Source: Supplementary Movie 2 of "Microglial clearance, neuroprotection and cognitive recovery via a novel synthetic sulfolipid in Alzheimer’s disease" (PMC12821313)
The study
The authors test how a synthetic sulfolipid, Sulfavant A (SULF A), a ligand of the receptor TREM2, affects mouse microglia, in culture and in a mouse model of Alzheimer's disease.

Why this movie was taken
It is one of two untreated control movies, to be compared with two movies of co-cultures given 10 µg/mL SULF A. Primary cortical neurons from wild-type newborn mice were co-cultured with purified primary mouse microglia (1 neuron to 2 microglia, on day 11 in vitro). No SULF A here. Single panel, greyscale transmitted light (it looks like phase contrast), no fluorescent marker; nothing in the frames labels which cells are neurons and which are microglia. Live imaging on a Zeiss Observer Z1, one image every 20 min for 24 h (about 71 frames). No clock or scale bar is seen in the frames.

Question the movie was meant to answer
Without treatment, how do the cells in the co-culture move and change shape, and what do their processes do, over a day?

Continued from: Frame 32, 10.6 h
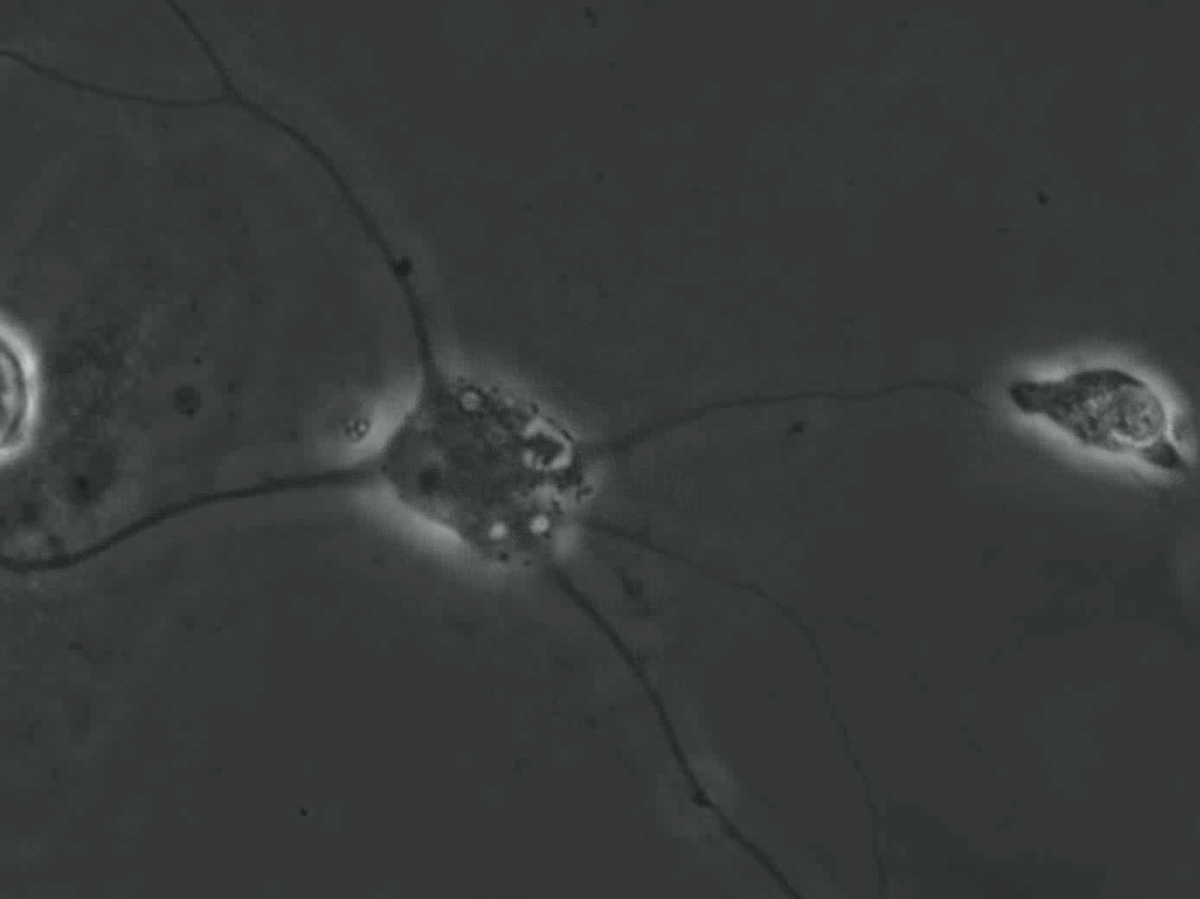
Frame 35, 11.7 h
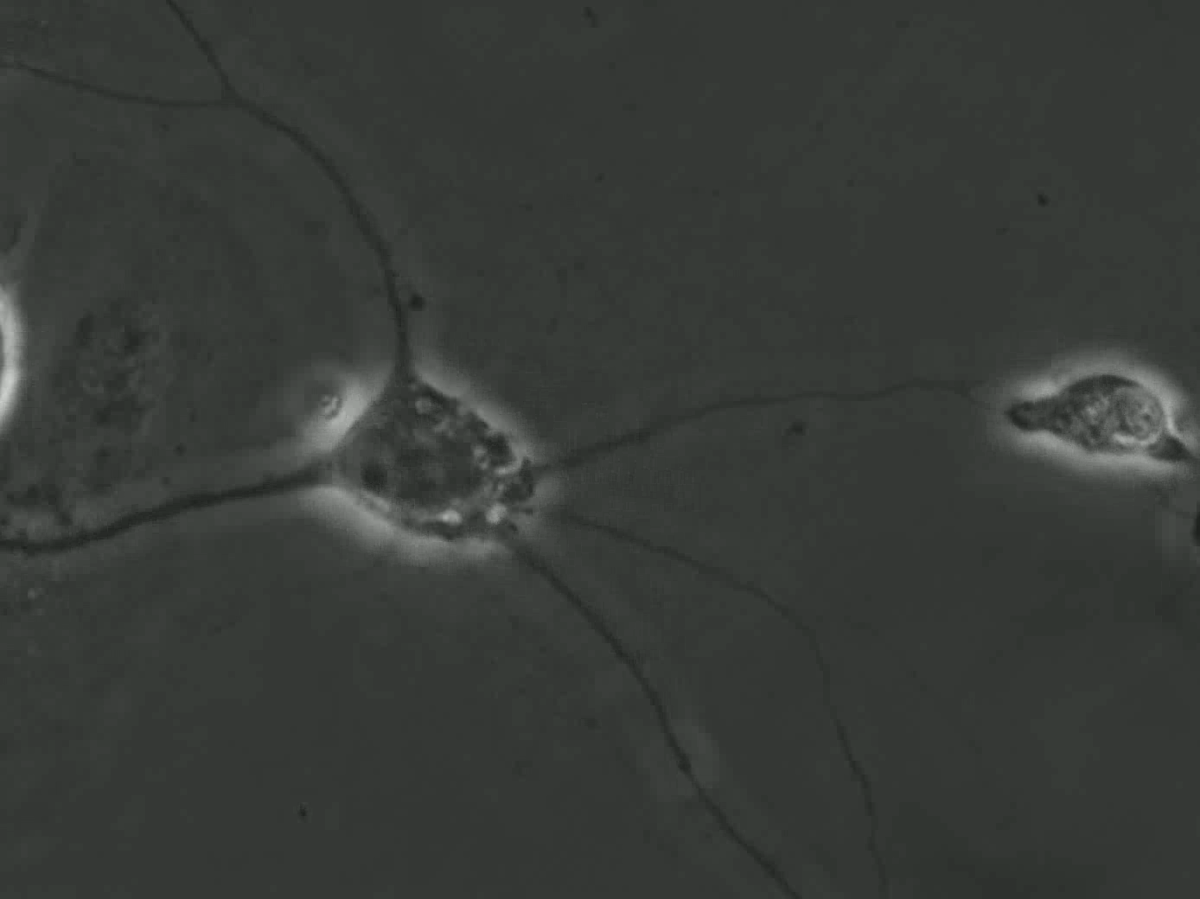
The central cell keeps translocating toward the spread cell, by roughly a quarter of its width, while its rear arbor stays behind. The bead on its lower process moves toward the body's former position, but the far shaft keeps its course, so the bead, a particle that settled there earlier, is probably sliding along an anchored process or being carried on its surface. The thin strand to the tapered cell keeps its far bends while its near part lengthens and darkens, suggesting the body pays out membrane and cytoplasm behind it. Ahead, the thickening process straightens again; its body compacts and its halo strengthens, reversing the flattening and consistent with renewed contraction.

The bead on the trunk slides inward by 11.3 h, then sits beside it at 11.7 h, supporting adhered debris. The rear vacuole's bright rim fades, weakening my swelling idea, though focus matters.

The drifting dark body reaches the spread cell's granular centre by 11.0 h and can no longer be told from the granules there; uptake cannot be judged. The tapered cell merely tilts; a dark rod-shaped body appears again beside it.

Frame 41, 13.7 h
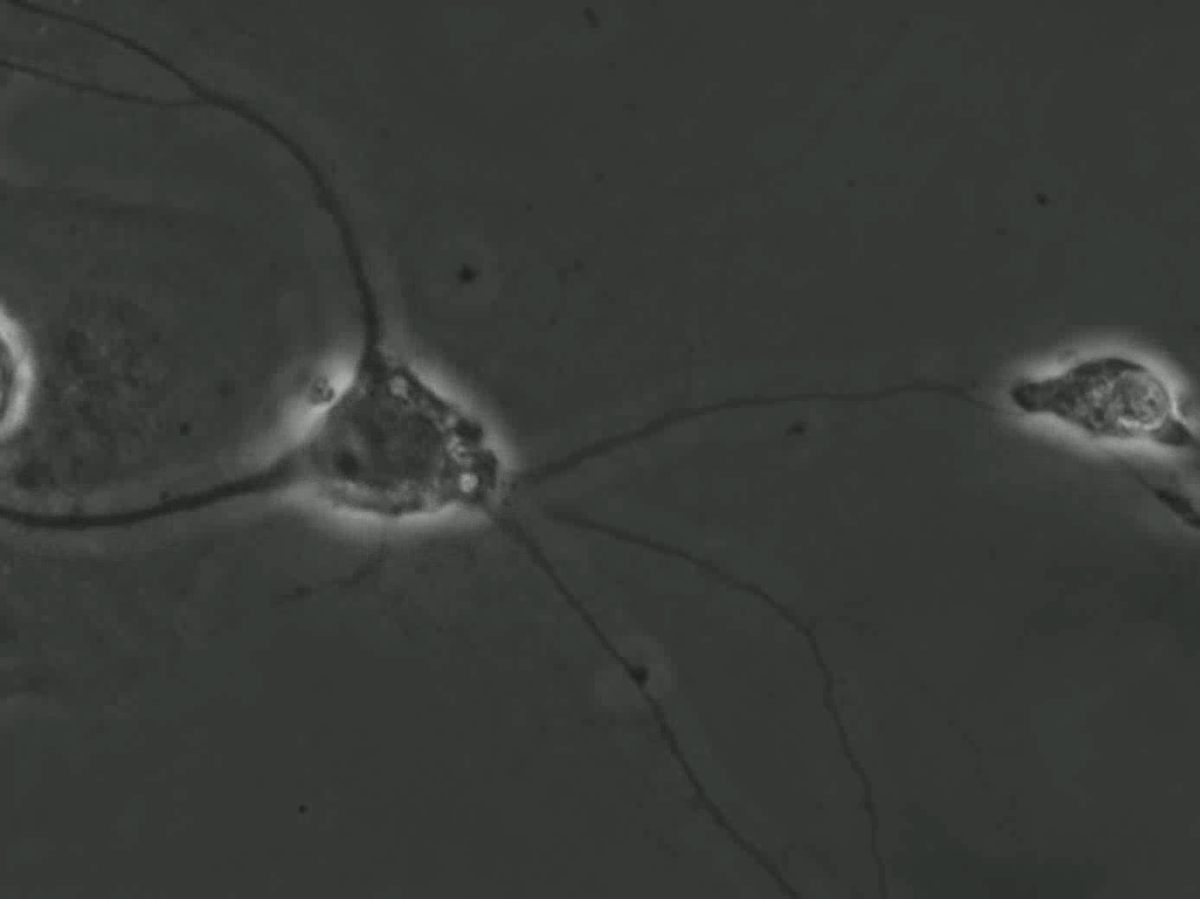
The central cell is still translocating toward the spread cell but has slowed, covering about a fifth of its width in two hours. Its trunk swings and bows that way, and one outer branch rotates until it runs almost alongside its sister, so tension on that side is probably being redistributed through shifting attachments. The dark fragment leaves the trunk by 12.0 h and then stays put, confirming loosely attached debris.

The bead on the lower process moves inward about half a body width and closes on the base, while the distal shaft stays anchored, as expected of a settled particle carried along the process's surface. Bright vesicles gather at the rear, and a fine twig appears below the body by 13.7 h, perhaps a new sprout.

The rounded cell turns lumpy at 12.0 h and smooth by 12.3 h; this second reversible episode favours active rim remodelling over death. Behind the tapered cell, a dark rod pivots on a thin strand, changing its angle between frames but hardly its length, about a third of the cell's. A probing process would be expected to lengthen and shorten, so a tethered fragment or small body is likelier.

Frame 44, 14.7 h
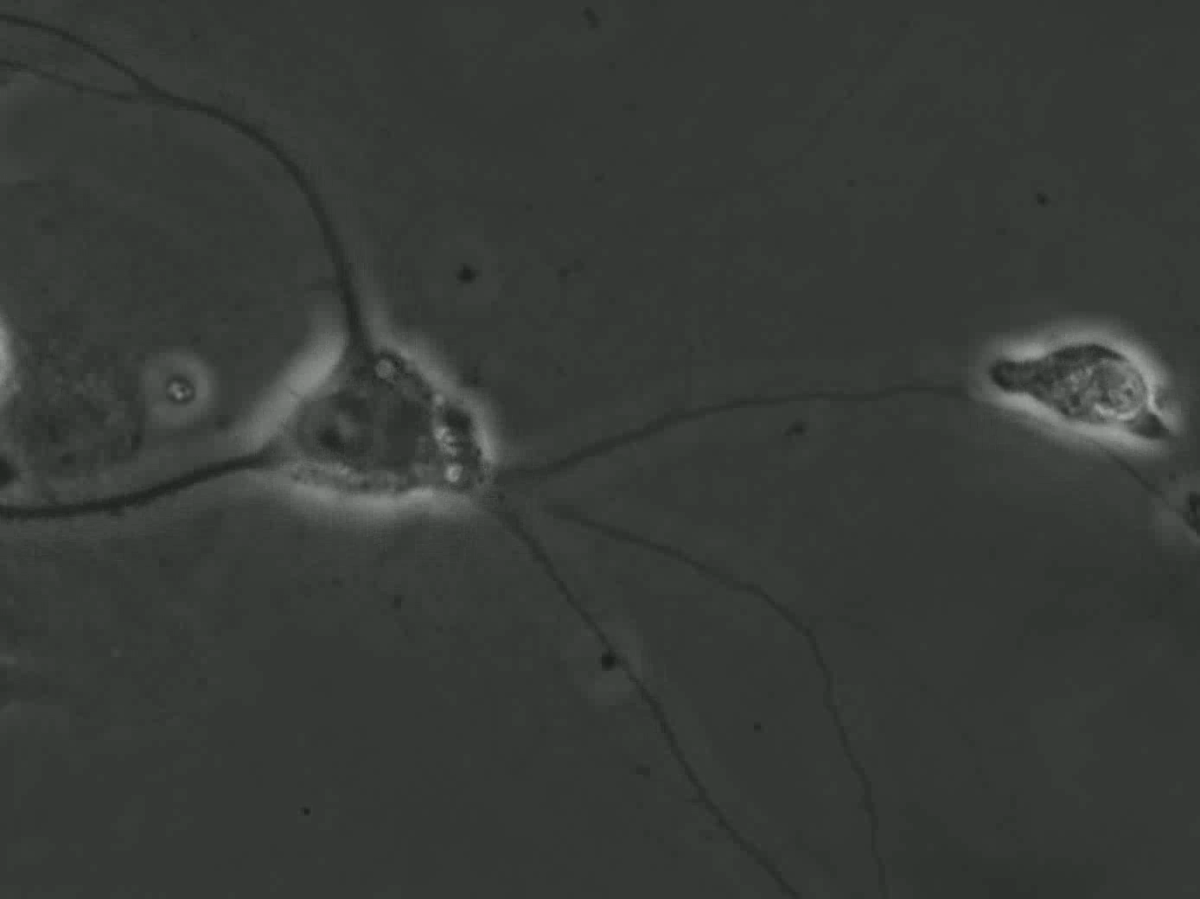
The central cell creeps another tenth or so of its width toward the spread cell while its trunk shifts further: the fork moves several times as far as the body, so trunk tension or anchorage is probably changing independently of body traction. The outgrowing process straightens by 14.1 h, then bows again, suggesting fluctuating tension rather than steady pull.

A granular particle at the leading edge comes free by 14.4 h and moves over the spread cell. This looks like release of attached debris, and there is no sign that it was engulfed. A fine thread then crosses the same margin, perhaps a filopodium or tether. The twig below the body is gone by 14.1 h, so a lasting new sprout is unlikely. The lower bead moves slightly inward as the nearby shaft swings, while its distal part holds.

The tapered cell advances its tip slightly along the strand by 14.1 h. Behind it, the dark rod swings through a wide angle at constant length, then moves outward by 14.7 h and uncovers a thin strand beneath it, so the strand apparently continues past the tapered cell. The rounded cell briefly advances, then retreats.

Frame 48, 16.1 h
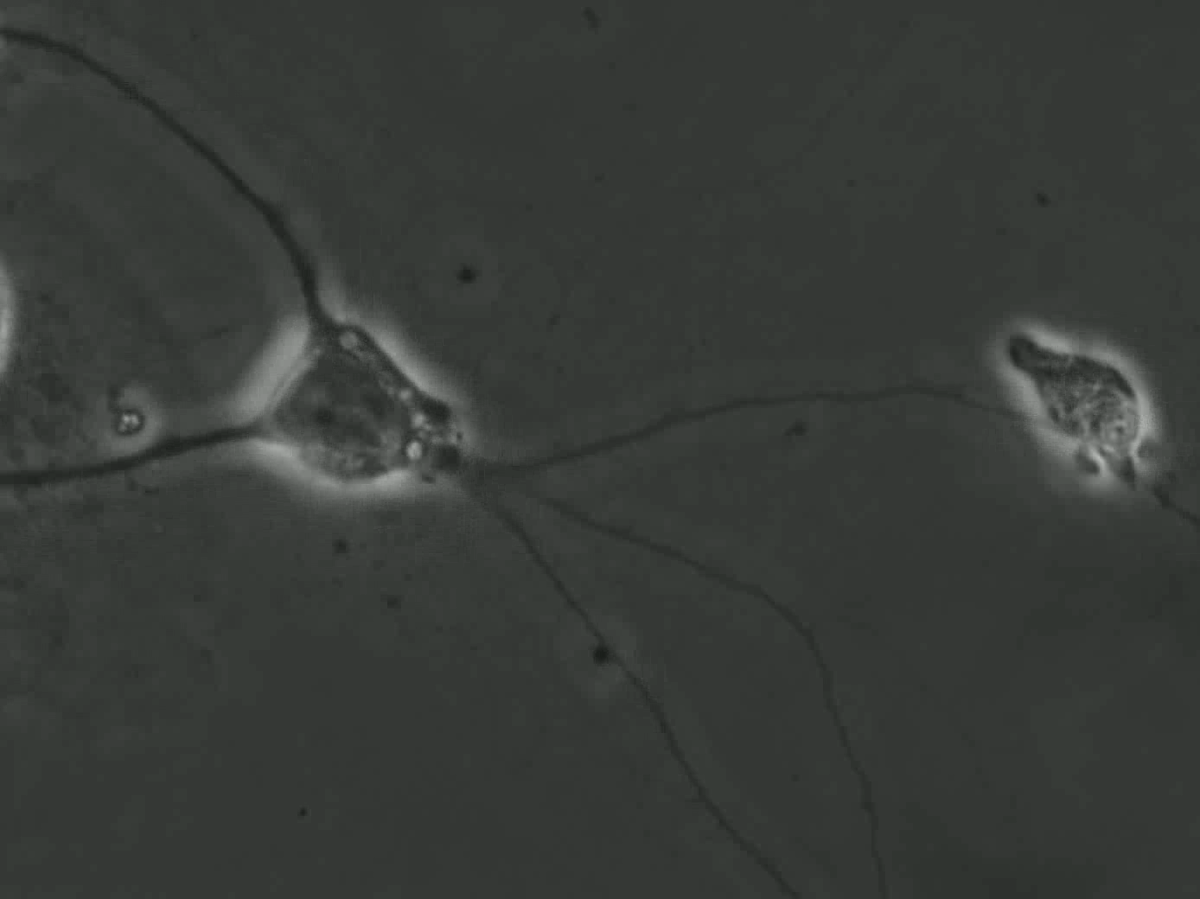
The central cell keeps moving toward the spread cell, by about a sixth of its width, and takes up slack ahead. Its bowed trunk straightens as the fork slides out of view, mostly by 15.8 h, fitting renewed tension on that side. Behind, the vesicle-laden rear narrows into a knobbly tail. The three trailing strands keep their distal bends and the lower bead barely moves, so the near shafts probably lengthen as the body leaves anchored processes behind.

The tapered cell mostly holds until 15.8 h, then by 16.1 h pivots its narrow end off the strand. The strand stays put and now meets the cell's side, so pulling through it is unlikely; it may continue underneath. The dark rod, still the same length as it pivots back and forth on the strand, is no longer seen apart from the cell at 16.1 h, when a second small stub appears beside the cell's lasting pointed end. The rod has probably come to lie against the cell, though a new lobe is possible.

The released particle travels slowly across the spread cell toward the outgrowing process, perhaps carried on its surface; no uptake is visible.

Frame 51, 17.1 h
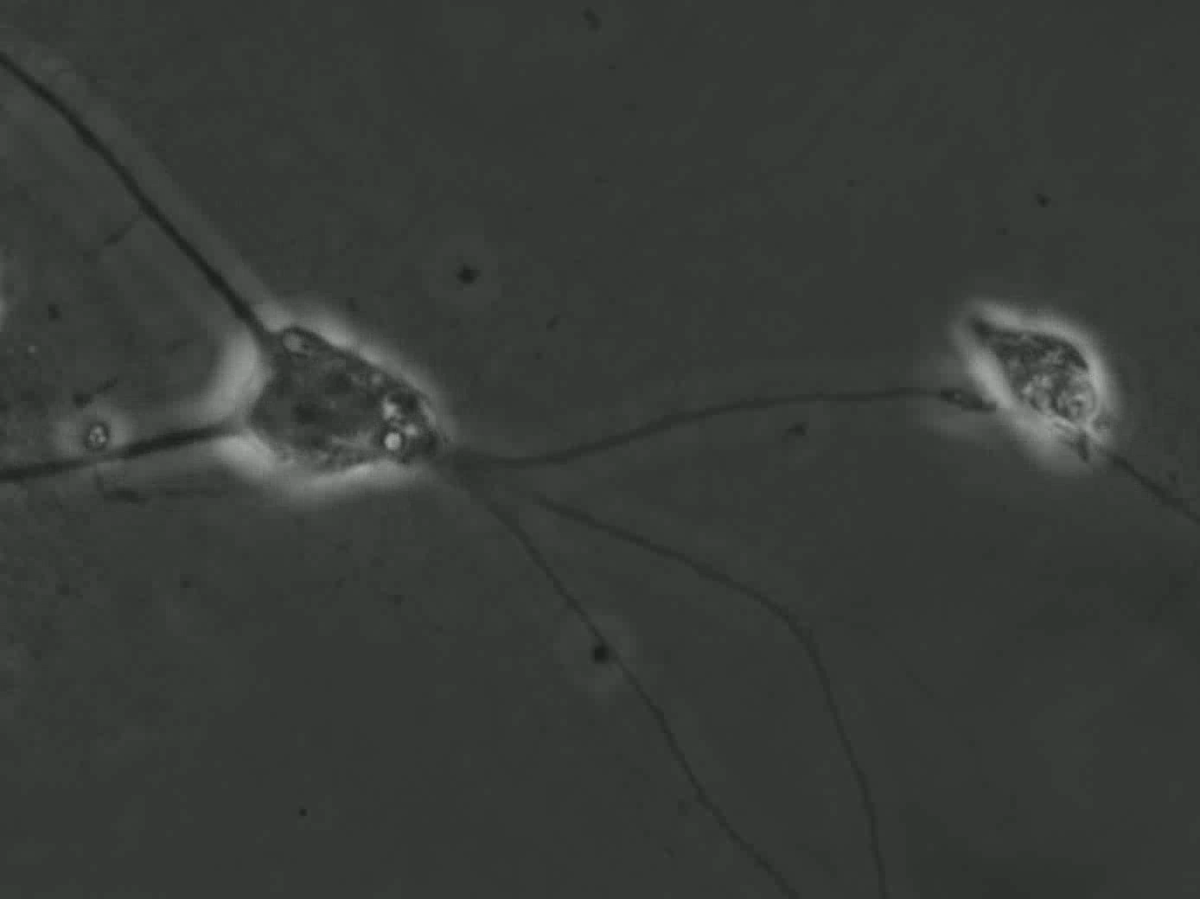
The central cell keeps moving toward the spread cell, by about a sixth of its width, but its trunk-side corner advances roughly twice as far as the other process's base. The trunk straightens mostly by 16.5 h and the body draws out behind it, as expected if renewed trunk tension pulls this corner forward. The knobbly rear folds into a smoother outline, while the lower bead stays put, so the tail is gathered in and the distal shafts remain anchored. Fine twigs appear on the trunk by 16.5 h: the outer one fades, while the inner one persists to 17.1 h and darkens, probably an actin-based filopodium stabilising.

The tapered cell moves about a third of its width toward the central cell. A dark body now lies on its leading side: round with a bright centre at 16.5 h, oblong by 16.8 h and a rod along the strand by 17.1 h. It matches the earlier rod in size, so it is probably that rod, seen end-on and then lying down, now on the other side of the cell; a short protrusion remains possible. The cell may be using the strand as a track, as microglia can. The released particle reaches the outgrowing process, still without visible uptake.

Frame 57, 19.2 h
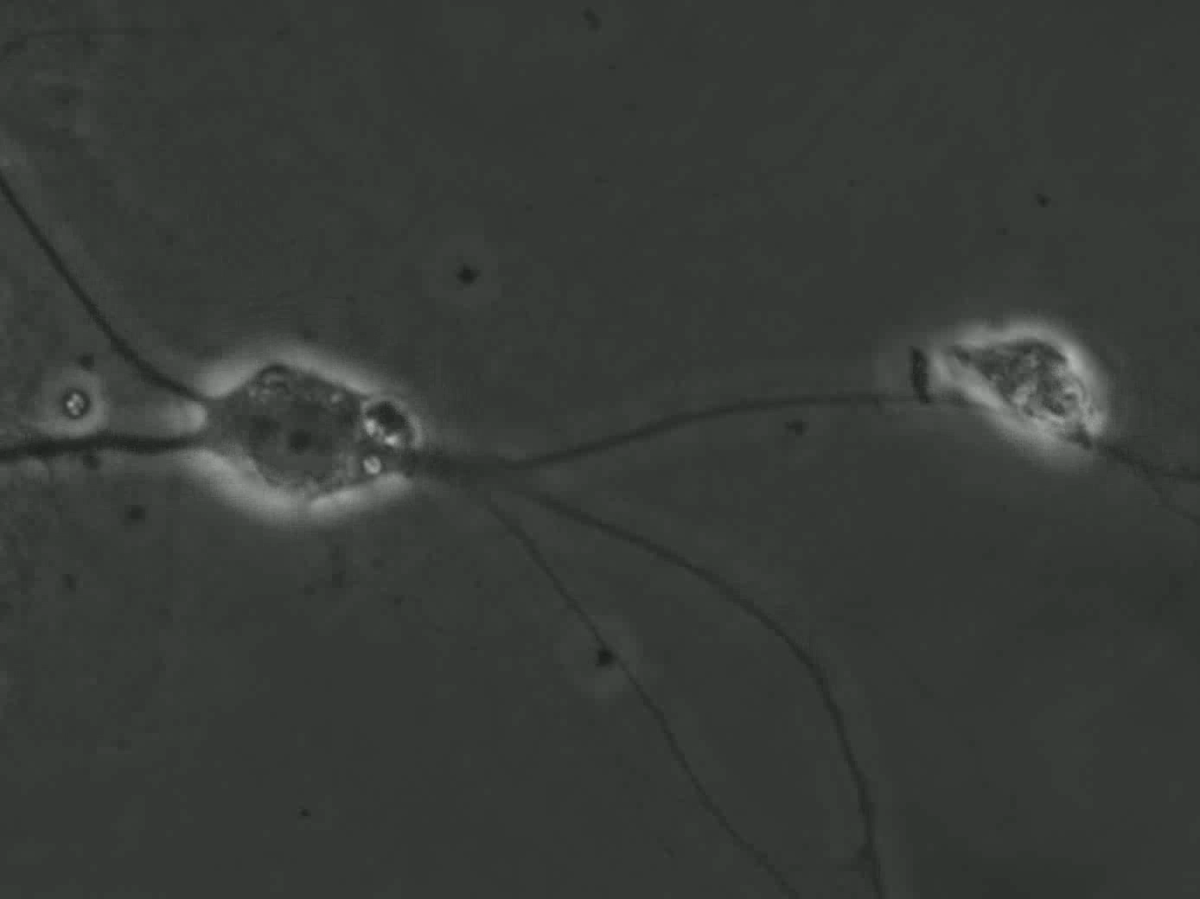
The central cell swings its leading side round rather than simply advancing. Its body moves only about a tenth of its width, while the trunk's base sweeps much further, mostly by 18.2 h, and closes on the outgrowing process's base. The straight trunk becomes curved, so its tension has probably eased or its anchorage beyond view has shifted. The body rounds, and a large round outline with a central dark spot stands out from about 17.8 h, probably the nucleus and its nucleolus, though focus may contribute. Vesicles gather in a rounded rear bulge above the stalk shared by the trailing strands, while the lower bead stays put. The trunk's inner twig vanishes by 17.5 h, so it was not stabilising.

The tapered cell makes little net progress, its upper end swinging back and forth. The dark rod ahead of it tips from lying along the strand to standing across it, clear of the cell at 18.8 h and of unchanged length. That makes a separate, tethered body likelier than a protrusion. The released particle leaves the outgrowing process without visible uptake.

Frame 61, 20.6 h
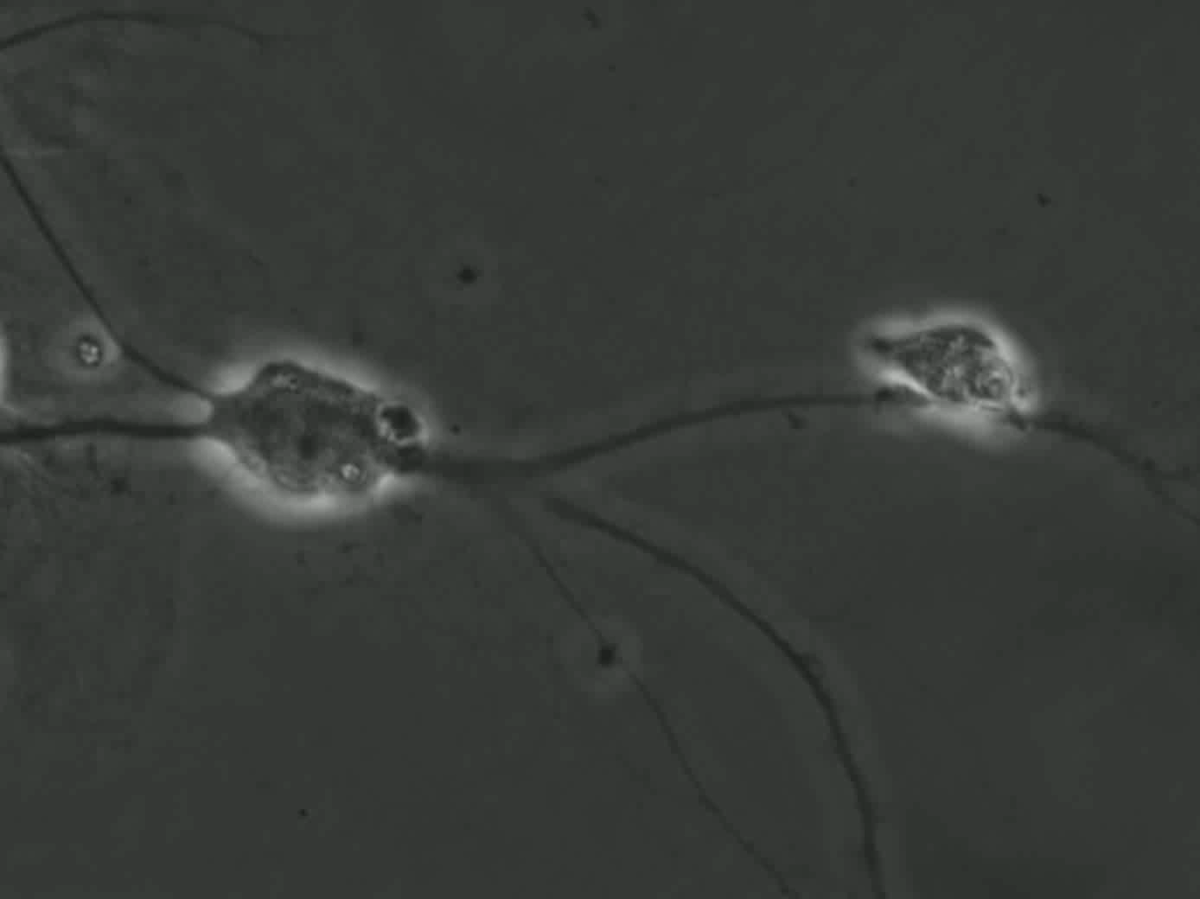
The tapered cell is now advancing along the strand toward the central cell, covering nearly half its length, mostly in two quick steps, by 19.5 h and again after 20.2 h. Such step-and-pause movement fits cycles of adhesion and contraction, as in microglial crawling. The dark rod ahead of it stays almost still until 19.9 h while the cell closes the gap, then moves forward with the cell, and by 20.6 h it lies along the strand at the cell's front. It could be a tethered fragment that the cell now pushes or carries, or have become attached to the cell; the cell's own narrow tip is still visible separately above it.

The central cell's translocation stalls, its leading corner even slipping back slightly. The trailing process toward the tapered cell and the nearby curved branch thicken, so cytoplasm may be flowing into them. A vesicle moves inward from the rear bulge.

A thin sheet with a faint rounded edge shows below the outgrowing process by 19.9 h, probably a spreading lamella of the spread cell or a neighbour. Beyond the spread cell, a thin process extends by 19.9 h, then darkens and arches, perhaps another neurite exploring. The released particle drifts to the trunk, with no uptake visible.

